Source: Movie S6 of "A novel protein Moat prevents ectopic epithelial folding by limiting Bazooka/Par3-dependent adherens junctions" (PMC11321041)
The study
The authors film and stain early Drosophila embryos at gastrulation, with and without moat, to test how contractile myosin and adherens junctions are patterned across the ventral epithelium. This tissue includes the ventral furrow and, at its most anterior end, the ectodermal anterior midgut (ectoAMG).

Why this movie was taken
It is one of a set comparing wild-type ventral furrow, wild-type ectoAMG and moat mutant ectoAMG. The text cites this one for the moat mutant (moat 2A/2A); the genotype is not printed in the frames. Live confocal imaging of the anterior region. Left panel: Sqh::Cherry (myosin light chain; contractile myosin shows as intense, pulsatile cortical signal). Middle: Ecad::GFP (spot adherens junctions as bright puncta, cell membranes as dim lines). Right: merge, Ecad green, Sqh magenta. Frames 30 s apart, clock 00:00 to 27:00 (mm:ss). Scale bar 20 µm. Anterior is probably left (inferred, not labelled).

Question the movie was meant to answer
In a moat mutant, where and when does myosin signal appear in the anterior ventral cells, and what happens to their apical shape and position?

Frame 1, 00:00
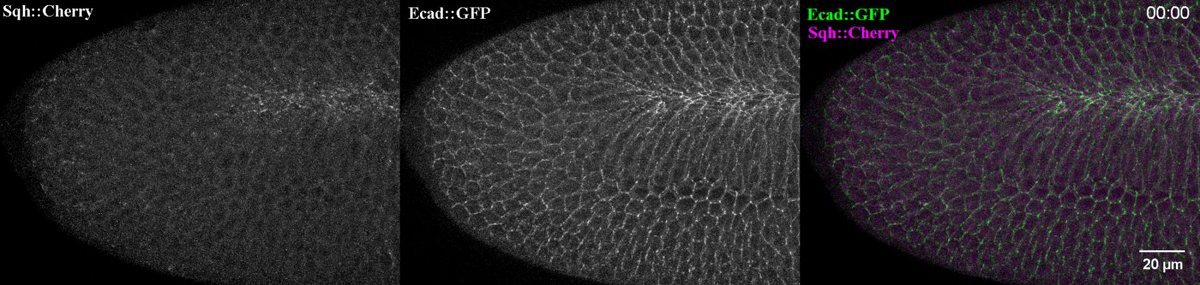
This is the ventral epithelium of a gastrulating *Drosophila* embryo, a single sheet of cells joined near their apices by E-cadherin junctions. In wild-type embryos, Twist and Snail program ventral mesoderm cells to constrict. Fog and T48 signalling activates Rho1 and Rok, and myosin pulses on the apical cortex pull on spot junctions, shrinking the apices until the sheet folds inward as the ventral furrow. The ectoAMG, at the anterior end of this domain, also constricts and invaginates, but later. The experiment asks whether that spatial and temporal difference in contractility survives without moat.

At the start, the mesoderm is already contracting. Sqh forms a patchy strip along the ventral midline that fades anteriorly, and E-cadherin there is crowded into small, crumpled apices. Flanking cells are drawn out toward the midline, as expected if the constricting cells are pulling on their neighbours, while more lateral cells stay polygonal. Anterior to the strip, probably including the presumptive ectoAMG, cells keep broad apices with dim, diffuse Sqh, so strong contractility has not visibly begun there. Cells just ahead of the strip point toward its end, probably under tension from it. One frame cannot show whether myosin is pulsing, or whether this timing is normal.

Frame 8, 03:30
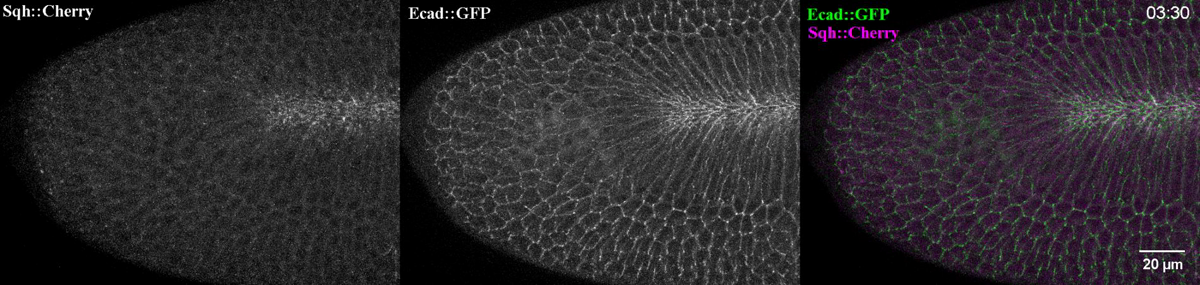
The mesoderm has strengthened its contraction, while cells anterior to it still show no comparable myosin activation. Over 3.5 minutes, Sqh along the midline consolidates from scattered patches into a dense, brighter band, and E-cadherin crowds into finely packed, narrow apices. This fits myosin networks in neighbouring cells becoming mechanically linked through their junctions. The flanking cells lengthen toward the midline, and those around the band's anterior end now fan in on it. They are probably being stretched passively, since their own Sqh remains low. The band's anterior edge also shifts posteriorly, probably because contraction draws that tissue backward, although loss of myosin from the foremost cells could contribute.

In the anterior region that probably includes the ectoAMG, cells remain broad. From about 01:00, a hazy E-cadherin patch spreads across several of them without matching Sqh. The optical section is probably grazing their apical membranes as the surface changes height, so the haze alone does not indicate constriction.

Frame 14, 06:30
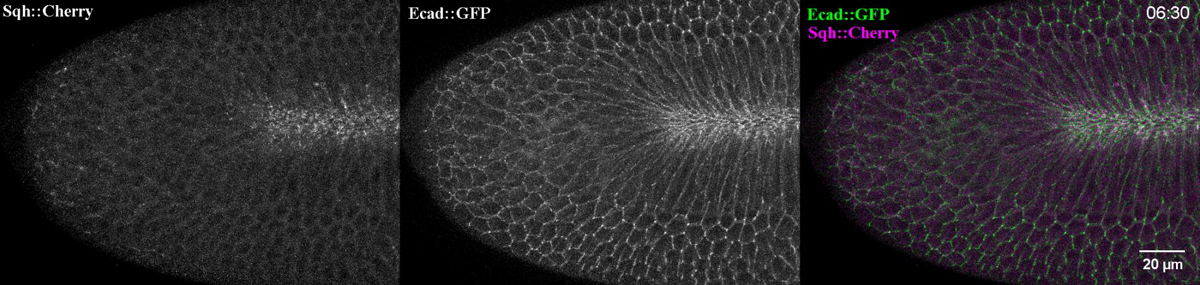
The mesoderm keeps building contraction but has not yet visibly folded, and the anterior cells still have not joined in. Along the midline, the packed apices all remain in the optical section. Thin dark gaps between their E-cadherin outlines were already there in the earlier frames and neither lengthen nor join up, so they are probably the interiors of apices that are narrow across the midline and longer along it, rather than a groove. Such a shape would fit tension along the band resisting shortening in that direction. Flanking cells remain drawn out into long, thin strips converging on it.

The Sqh domain becomes broader at its anterior end and more granular, with faint signal reaching outward and slightly forward by 06:30. Cells at the margin may be recruiting myosin, or the curving surface may be bringing more apical cortex into the section. Either way, the band's earlier posterior retreat does not continue.

Further forward, the likely ectoAMG cells keep open apices without a coherent Sqh patch, and their E-cadherin haze softens without progressive constriction. Scattered faint Sqh lines and puncta near the anterior tip are probably junctional myosin, too sparse to indicate a contractile domain.

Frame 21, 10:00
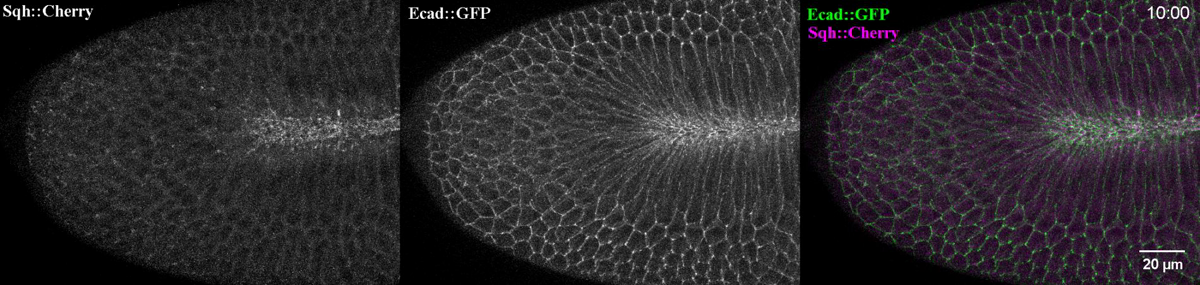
The mesoderm stays under strong contraction, and its posterior part is narrowing toward folding. Farther posteriorly, the Sqh band shrinks from about 18 to 10 µm across as its margins draw toward the midline, and at the posterior edge of the field it starts to fork into two rows by 10:00. Apices there are probably constricting further or starting to sink. At its anterior end the band stays broad and splayed, with cells still fanning into it. Flanking cells remain stretched with low Sqh, consistent with passive loading. Bright Sqh clusters change between frames, suggesting a dynamic myosin network, although 30 s sampling cannot resolve individual pulses.

In the likely ectoAMG region, faint Sqh puncta become somewhat more numerous and more scattered across the anterior cap but do not form a coherent contractile patch. The E-cadherin haze gives way to clearer, open cell outlines, supporting a change in optical section rather than constriction. Strong myosin therefore remains confined to the mesodermal band at this stage.

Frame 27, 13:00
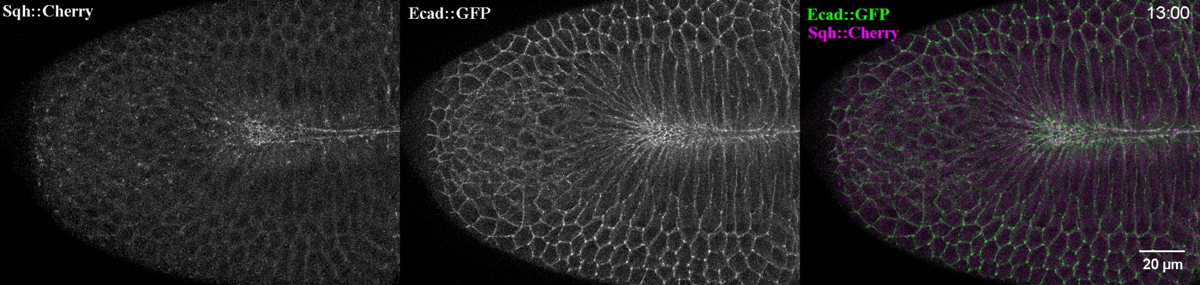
The mesoderm is now clearly folding inward, with the posterior part of the visible furrow ahead of its anterior end. From about 10:30 at the posterior edge of the field, and farther forward by 11:30, the Sqh band resolves into two thin lines flanking a dark seam, and by 13:00 E-cadherin shows the same paired margins. The packed apices between them have probably sunk below the optical section, leaving myosin-rich cells at the furrow lips. The flanking cells follow the lips toward the midline while their own Sqh stays low, as expected if they are being pulled in. From about 12:30, a line of Sqh-bright junctions also crosses the tissue at the posterior edge of the field, probably the cephalic furrow starting.

At the anterior end, a compact cluster of constricted apices remains at the surface with granular Sqh. From about 11:00, short Sqh streaks radiate from it along the fanning cells, probably myosin at junctions under tension.

Further forward, the likely ectoAMG cells have only scattered Sqh puncta and faint outlines, though the puncta nearest the fan are more numerous by 13:00. Some central apices look smaller and less distinct, but without a coherent myosin patch this could be tissue curvature rather than constriction.

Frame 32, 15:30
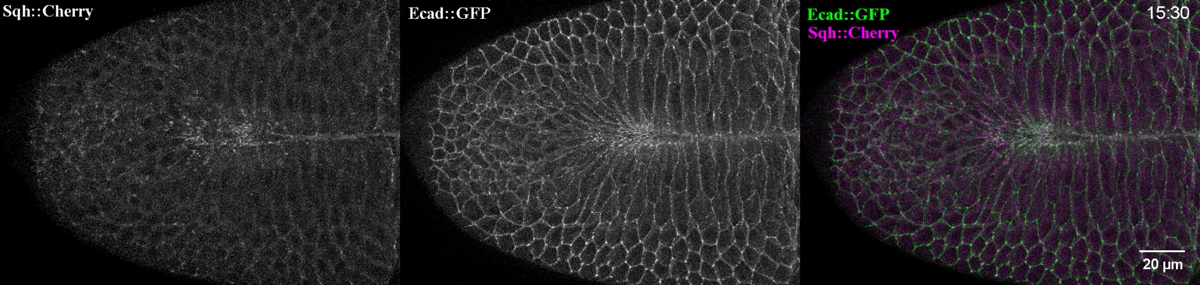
The mesoderm is closing its furrow from behind, while myosin activation spreads forward from the anterior end. Farther back, the paired Sqh and E-cadherin lips draw together into a single faint midline seam by 15:30. Their Sqh dims, probably because the myosin-rich apices have moved below the optical section, although some disassembly is possible.

The anterior cluster stays at the surface and shifts slightly forward, probably as the furrow takes in cells behind it. From about 13:30 to 14:00, coarse Sqh clusters appear among the fanning cells ahead of it and persist, reaching farther forward than the cluster itself has moved. This suggests new myosin recruitment there, beyond the tension-aligned junctional streaks I inferred earlier. These cells could be late-constricting anterior mesoderm or the posterior edge of the ectoAMG; neither marker can distinguish them.

Most of the likely ectoAMG still shows open apices and scattered Sqh puncta, without coordinated constriction or inward folding.

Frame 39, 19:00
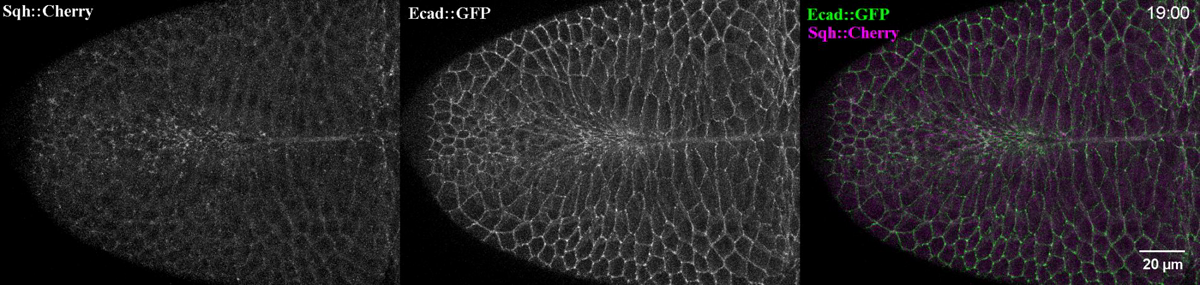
The anterior mesoderm is now being drawn into the furrow, while myosin activation keeps moving forward in a loose, patchy form. The closed seam lengthens anteriorly as E-cadherin lips form at the back of the constricted cluster and close up, and the cluster becomes looser and shifts forward. Its posterior cells have probably sunk below the section as more anterior cells constrict. Beside the closed furrow, the cells reaching the midline are shorter and broader. Either the stretched cells are relaxing, or they have rolled in and less deformed neighbours have replaced them.

Ahead of the cluster, Sqh clumps extend farther forward among the fanning cells, and by 19:00 they grade into the scattered puncta of the likely ectoAMG. Some apices there look smaller and E-cadherin is more punctate, so constriction may be beginning in its posterior part. The myosin remains discontinuous, however, with no distinct ectoAMG pit, and passive pull toward the furrow could also reshape these cells.

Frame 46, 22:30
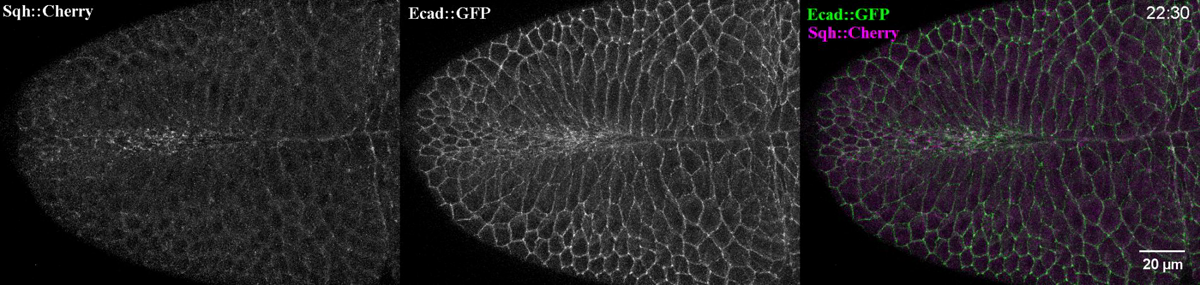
The furrow keeps progressing forward, and the loose anterior myosin gathers toward the midline. A narrow notch between Sqh-lined lips persists at the back of the constricted cluster and moves forward with it: the lips close behind while the crowded E-cadherin zone extends anteriorly, as expected if posterior apices sink and cells ahead constrict in turn. A small forward drift of the whole tissue adds to this shift.

By 22:30, the scattered Sqh clumps ahead of the cluster form a narrower midline streak, grading into fine puncta near the anterior tip. E-cadherin along this streak is now clearly brighter than in lateral cells, where earlier it was about equal. Flanking cells converge on it as long strips. Myosin-bearing cells have probably been brought together by constriction and inward pull, with possible loss of Sqh at the sides. Because these cells lie just ahead of the furrow end, many are probably ectoAMG.

Cells near the anterior tip keep distinct outlines, though some near the midline narrow and lengthen toward the cluster. This looks more like stretching than independent constriction, and some of them may lie ahead of the ectoAMG, in the future stomodeum. A separate ectoAMG pit has not appeared.

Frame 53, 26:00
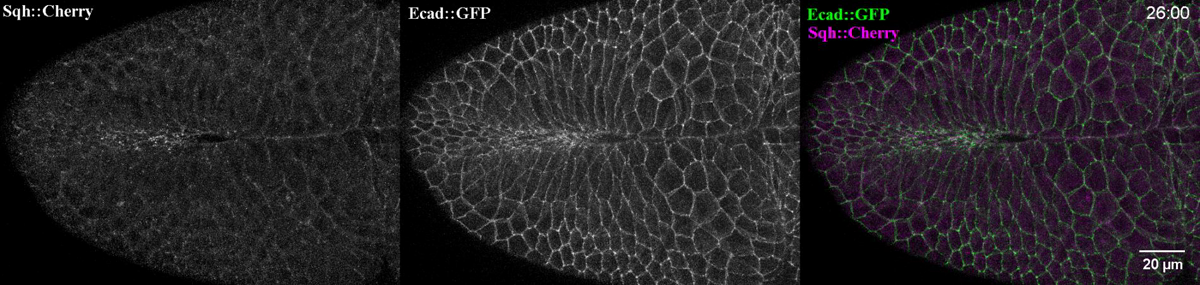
The anterior end of the furrow is now folding into an open pocket, while myosin ahead of it stays in a narrow, patchy streak. The narrow notch behind the constricted cluster deepens from about 23:30 and widens into a dark opening, about 7 µm long at 25:00 and 11 µm at 26:00. Apices there have probably sunk below the section faster than the lips can meet. Behind it the seam stays closed.

Ahead of the opening, crowded E-cadherin puncta and Sqh clumps become more tightly aligned along the midline, and the lateral strips still converge on them with little Sqh of their own. These cells, probably largely ectoAMG, look actively constricted, although pull from the furrow must add to their narrowing. Cells near the tip keep recognizable outlines and form no separate pit.

Beside the closed seam, cells become broad and rounder from about 23:30. Tissue there moves forward by about 6 µm just behind the pocket but only about 2 µm near the cephalic furrow, so this zone is lengthening while the streak ahead is compressed. Mitotic rounding is the likelier cause, since in other work dividing head cells more than double their apical area (PMC12527948); relaxation after furrow closure remains possible, and no divisions are visible.

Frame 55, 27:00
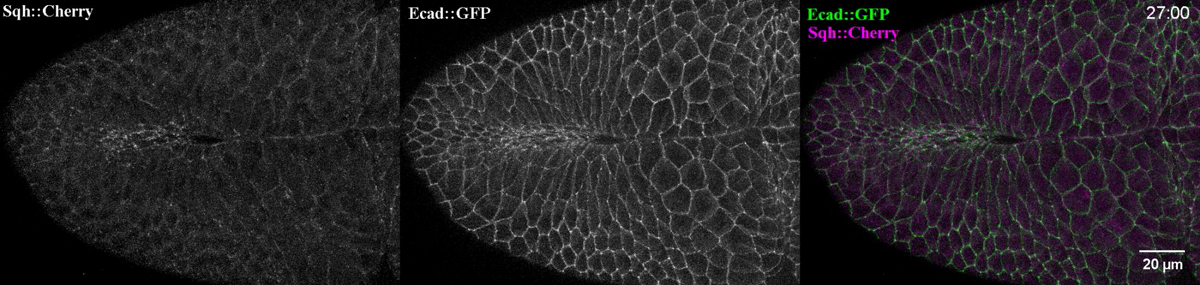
The furrow's anterior end is still drawing cells into the open pocket, and no separate ectoAMG pit has formed by the end of the movie. The pocket persists and creeps forward about 2 µm. Tissue behind and beside it advances by 1–2 µm, while cells beside the front of the streak barely move, so the stretched strips between them become slightly crowded along the head-tail axis. Inward pull at the pocket probably contributes, as could pushing from the enlarged cells behind it, because forward motion falls to under 1 µm near the cephalic furrow.

Sqh stays in a compact, clumpy streak ahead of the pocket, among packed E-cadherin puncta, and grades into sparse specks toward the tip. Cells near the tip keep their outlines.

In this moat mutant, myosin and crowded junctions thus spread from the mesoderm forward into the likely ectoAMG. In the companion wild-type embryo at a similar stage of furrow closure, Sqh stays within a small closing rosette, and cells ahead of it keep broad apices with dim junctions; their region gathers inward only much later. The contractility here therefore looks premature and spatially extended, rather than weakened. The missing pit does not argue against this, since in wild type it would not be expected yet.

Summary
The ventral mesoderm contracts through apical myosin coupled by E-cadherin junctions. At 00:00, Sqh already marks a midline strip with crowded apices. By 03:30–06:30, this is a dense band that stretches low-Sqh flanking cells toward it. From about 10:30 the posterior part folds, leaving paired Sqh-lined lips that close into a seam by 15:30. Closure then advances anteriorly as the constricted cluster is drawn in behind, with a narrow notch persisting at its rear. Myosin also spreads forward: sparse puncta increase across the anterior cap by 10:00, coarser clusters form ahead of the mesodermal band from about 13:00–14:00, and these gather into a midline streak by 22:30, where E-cadherin also brightens. From about 23:30 the notch enlarges into a pocket that is about 11 µm long by 26:00 and remains at 27:00. Cells ahead of it narrow and crowd, while cells near the tip keep their outlines. Mechanical roles are inferred from shape, since tension was not measured.

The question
Strong myosin first occupies the mesoderm (00:00–06:30) while the likely ectoAMG has open apices and little Sqh. Myosin then appears anteriorly as scattered puncta and clusters (10:00–15:30) and becomes a patchy midline streak (22:30–27:00). Apices along the streak shrink or narrow and shift toward the midline, and those at its posterior end appear to sink into the pocket (23:30–27:00). The companion wild-type movies differ. As the furrow closes, Sqh is confined to a small rosette that sinks through a round pit, and cells ahead stay broad with dim junctions and few Sqh puncta; their region gathers inward only from about 55 minutes into the longest wild-type movie, which opens with the ventral furrow already constricting. Loss of moat therefore appears to let ectoAMG cells assemble contractile myosin and concentrate junctions too early, so that they extend the furrow forward. The limits are one embryo per genotype here, no shared clock, unknown display scaling and an unmarked ectoAMG boundary, so late mesoderm and passive pull may contribute. Cells near the tip may be future stomodeum rather than ectoAMG.

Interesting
1. The myosin front advances roughly 60–70 µm, mostly between 12:30 and 22:00, beyond what tissue drift seems to explain. Tension could relay activation from cell to cell, as in the posterior midgut. Alternatively, junctions retained without moat could let ectoAMG cells hold myosin that wild-type cells would not; a companion movie comparing the genotypes shows brighter junction-like spots in the mutant. I am fairly sure of the advance, unsure of the cause. Laser-isolating the anterior cells, and lowering E-cadherin in the mutant, would separate these.

2. Cells beside the closed seam become large and rounded from about 23:30. Mitotic rounding is likely: in the wild-type embryo, rounded cells next to the cephalic furrow go on to form Sqh rings. The forward tissue motion falls off across this zone, so the swelling cells may also push the tissue ahead. The shape change is clear, the push uncertain. A histone marker, or a string mutant to block mitosis, would test this.

3. A transverse line of crowded junctions with Sqh develops at the posterior edge of the field from about 12:30. This is very probably the cephalic furrow, which lies in the same place in wild type and might hold the tissue ahead of it. Confidence is low for the mechanics. A wider field, and embryos lacking the furrow (buttonhead or eve mutants), would test this.

